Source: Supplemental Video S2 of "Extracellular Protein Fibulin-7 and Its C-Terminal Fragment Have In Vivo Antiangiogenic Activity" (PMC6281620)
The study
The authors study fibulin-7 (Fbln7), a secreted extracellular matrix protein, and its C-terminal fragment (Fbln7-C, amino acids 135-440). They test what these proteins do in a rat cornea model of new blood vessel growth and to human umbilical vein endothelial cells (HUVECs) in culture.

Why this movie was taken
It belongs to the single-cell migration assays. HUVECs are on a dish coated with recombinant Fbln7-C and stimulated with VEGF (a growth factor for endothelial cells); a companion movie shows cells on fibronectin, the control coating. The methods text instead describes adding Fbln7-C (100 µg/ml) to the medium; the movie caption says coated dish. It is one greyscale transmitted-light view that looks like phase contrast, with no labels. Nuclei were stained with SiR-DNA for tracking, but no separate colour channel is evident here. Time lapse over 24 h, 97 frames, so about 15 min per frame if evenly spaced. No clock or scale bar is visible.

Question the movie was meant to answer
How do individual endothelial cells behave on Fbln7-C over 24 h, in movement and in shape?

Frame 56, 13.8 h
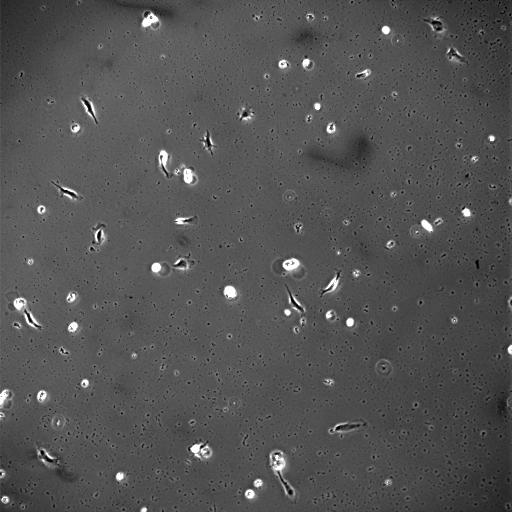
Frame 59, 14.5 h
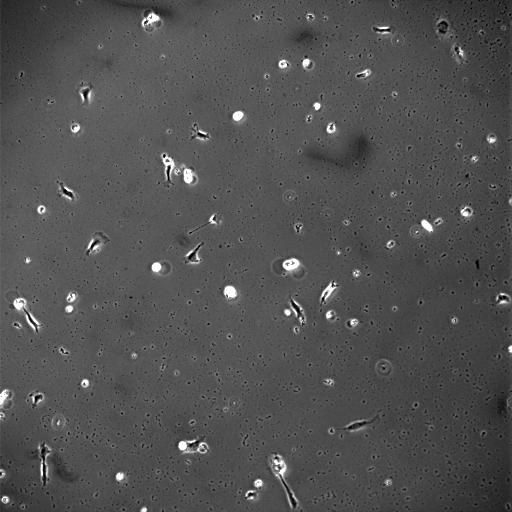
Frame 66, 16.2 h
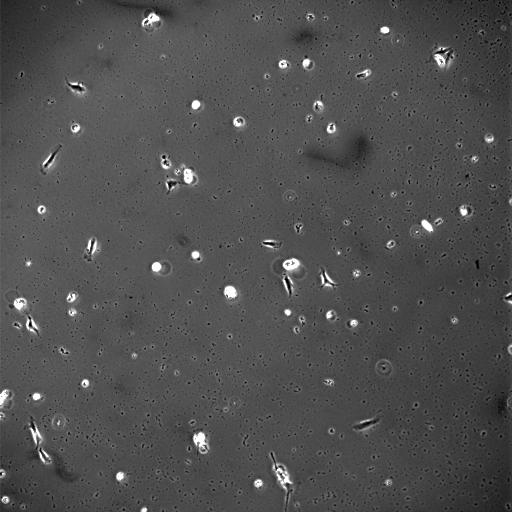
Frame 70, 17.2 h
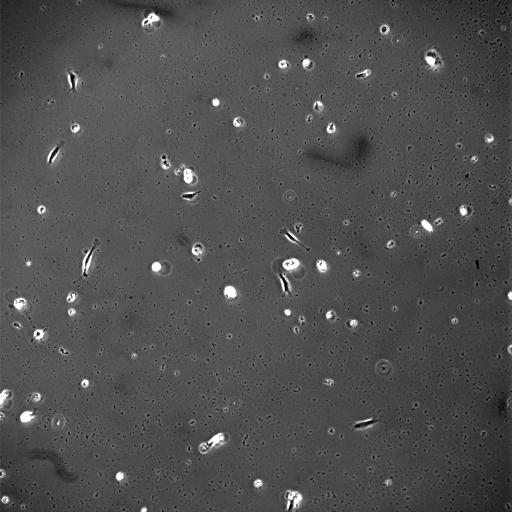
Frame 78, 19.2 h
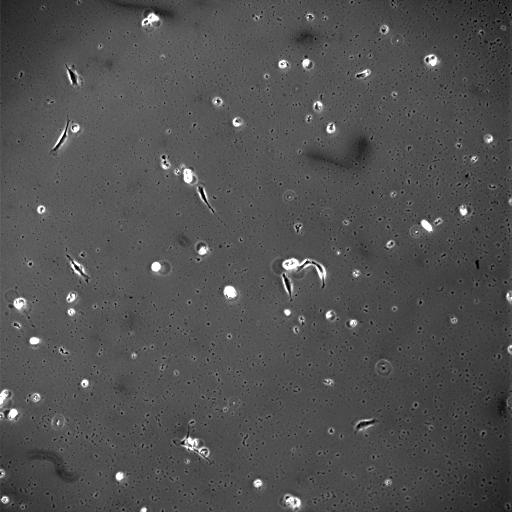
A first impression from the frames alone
Roughly two-hour lag between final rounding and loss of phase brightness, with recovery usually happening earlier. Several cells that round for good turn dull and granular after a similar delay, although they round at different clock times. Approximate examples: left side near the blister about 13.8 to 16 h; above centre about 14.5 to 16.2 h; lower left 14.8 to 17.0 h; left of centre 15.2 to 17.0 h; spindle beside the early sphere and the left star 19.8 to about 21.5-21.8 h. Spheres that re-spread as one cell mostly do so in about 1 to 1.7 h. This looks like a decision window: re-attach early, or die after a fairly fixed interval. The simultaneous dulling of three spheres at 16.5-17.0 h then follows from similar rounding times and needs no shared trigger. That dulling means membrane failure, and that detachment is the cause (anoikis), are inferences. Exceptions exist, such as one sphere bright for about six hours and a lower-left daughter that stays bright longer.

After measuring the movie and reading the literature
Most permanently rounded cells dull within 2.5 hours
In one film of vessel-lining cells on a fibulin-7 fragment, 18 of 21 cells that rounded up for good went abruptly dull 1.25 to 2.5 hours later at widely different times of day, most shrinking first, which fits ordinary cell death although no death marker was recorded.

The tests that would prove cell death or its cause cannot be run here: the film has no death, caspase or membrane signal, there is one dish per coating, and scoring was not blind. What follows is morphology and timing.

Endothelial cells on the Fbln7-C dish often pull in and become bright spheres. Some spread again, a few divide, and others turn dull and stay. In 18 of 21 scored permanent roundings, dulling came 1.25 to 2.5 h later (median of all 21, 1.75 h); three took 3 to 4.25 h. These moments lie between 5.75 and 21.5 h, so no shared late trigger is required. Longer lags did occur earlier in the film (rho -0.53, p=0.014), so the interval is narrow but not strictly fixed.

The first reader saw a decision window. Part of that holds: of spheres still bright after 1.25 h, 2 later recovered and 20 dulled. But a cell can recover only before it dies, so early recovery is partly built in. Recoveries also occurred at 1.75 and 2.75 h, an unscored cell stayed mostly round for about 2.5 h before partly spreading, and an apparent slow recovery was a division.

Shrinkage adds information. Within the first 45 minutes, 17 of 20 dying spheres but 2 of 9 recovering ones fell to 0.80 or less of their starting area; at two other thresholds it was 16 of 20 and 2 of 9 (Fisher p=0.002 to 0.01). The cut-off was chosen afterwards, and one cell recovered after falling to 0.70. Brightness then fell sharply at the dulling frame in 16 of 19 cells followed to that point. Swelling at that moment depends on threshold (19, 15 or 10 of 20).

Contraction, volume loss and membrane failure are the known course of apoptosis with secondary necrosis in culture. I think the lag is most likely the length of that course, with rounding part of dying, at about 65%. Death triggered by detachment remains possible, because early shrinkage could follow loss of adhesion. Published work shows that shrinkage alone can be reversed in neurons.

The fibronectin film gives only partial support: seven readable deaths, the same median, but 4 of 7 inside 1.25-2.5 h. I do not claim equal lags or a coating effect on death.

Fig. 5, Fig. 4, the supplement and the text passages read do not report rounding or dulling. New here is the HUVEC timing and the shrinkage contrast, both from one dish. Blind scoring, replicate dishes and death dyes come next.

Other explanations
1. Anoikis with a decision window (first reader). For: of spheres still bright after 1.25 h only 2 recover and 20 dull. Against, weakly: recovery must precede death, so early recovery is partly built in; recoveries at 1.75 and 2.75 h, plus x250,y492; dying cells mostly shrink more already in the first 45 min. Early shrinkage could also be the first effect of detachment, so this film cannot exclude it. About 25%.
2. Some recoveries are mitoses: true for x366,y349 (two daughters), likely for x374,y27 and x36,y409; these three are not among the nine. Explains part of the first reader's recovery class only.
3. Shared clock-time trigger: dulling spans 5.75-21.5 h, so not needed, although the trend in lag with time leaves room for slowly changing conditions. About 5%.
4. Optical artefact: neighbours stay bright and the field is stable. About 3%.
5. A bad well or protein batch, or light or dye damage: cannot be tested with one film per coating; concerns why cells die.

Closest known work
Nearest: PMC12697764 (opened, passages), time lapse of HeLa cells with SYTOX showing shrinkage followed by blebbing in a study of secondary necrosis. Same: shrinkage in dying cells, and loss of membrane integrity as the late step. Differs: cell type, inducer, dyes. Left as new: the per-cell HUVEC lag (18 of 21 at 1.25-2.5 h), and early shrinkage differing between dying and re-spreading cells, in one film without dyes.
PMC5713361 (opened, passages): review; contraction and partial detachment belong to apoptosis, followed in culture by secondary necrosis; a slow round form takes hours.
PMC10329692 (opened, passages): neurons recover from shrinkage and blebbing but not from cytochrome c release; so shrinkage alone is not known to be irreversible, which speaks against a strong form of my reading.
PMC12384366 (opened, passages): label-free imaging of contraction in apoptosis and rupture in necrosis, HeLa.
PMC4280138 (opened, passages): anoikis in rabbit aortic endothelium after 96 h; no single-cell timing in the passages.
PMC13631255, PMC6288192 (opened, passages): secondary necrosis, mainly in immune cells.
PMC4461398 (abstract only): caspase threshold separating cells that live from those that die.
No HUVEC rounding-to-dulling time was found in 10 searches.

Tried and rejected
Rejected: dulling at one clock time (5.75-21.5 h); memoryless dulling; drift or duplicate frames; an absolute time limit for recovery.
Withdrawn from my first version: that the lag is the same on fibronectin (4 of 7 at 1.25-2.5 h); swelling as a robust sign (10 of 20 at threshold 100); 14 of 21 for the abrupt drop (now 16 of 19); that the coating changes how many cells die (one dish each, rate not measured).
Against my reading, also: on fibronectin only 3 of 5 measured dying cells shrank to 0.80 or less in 45 min at threshold 45 (4 of 5 at 70 and 100); in x302,y62 and x87,y384 the main shrink came late, about 1-1.25 h before dulling, so rounding is not always the start.
Not done: blind second scoring, formal competing-risk curve with censoring, recovery shrinkage on fibronectin. Objects already bright at frame 1 and cells rounding near the end (e.g. x69,y77; fibronectin x259,y338) were not scored.

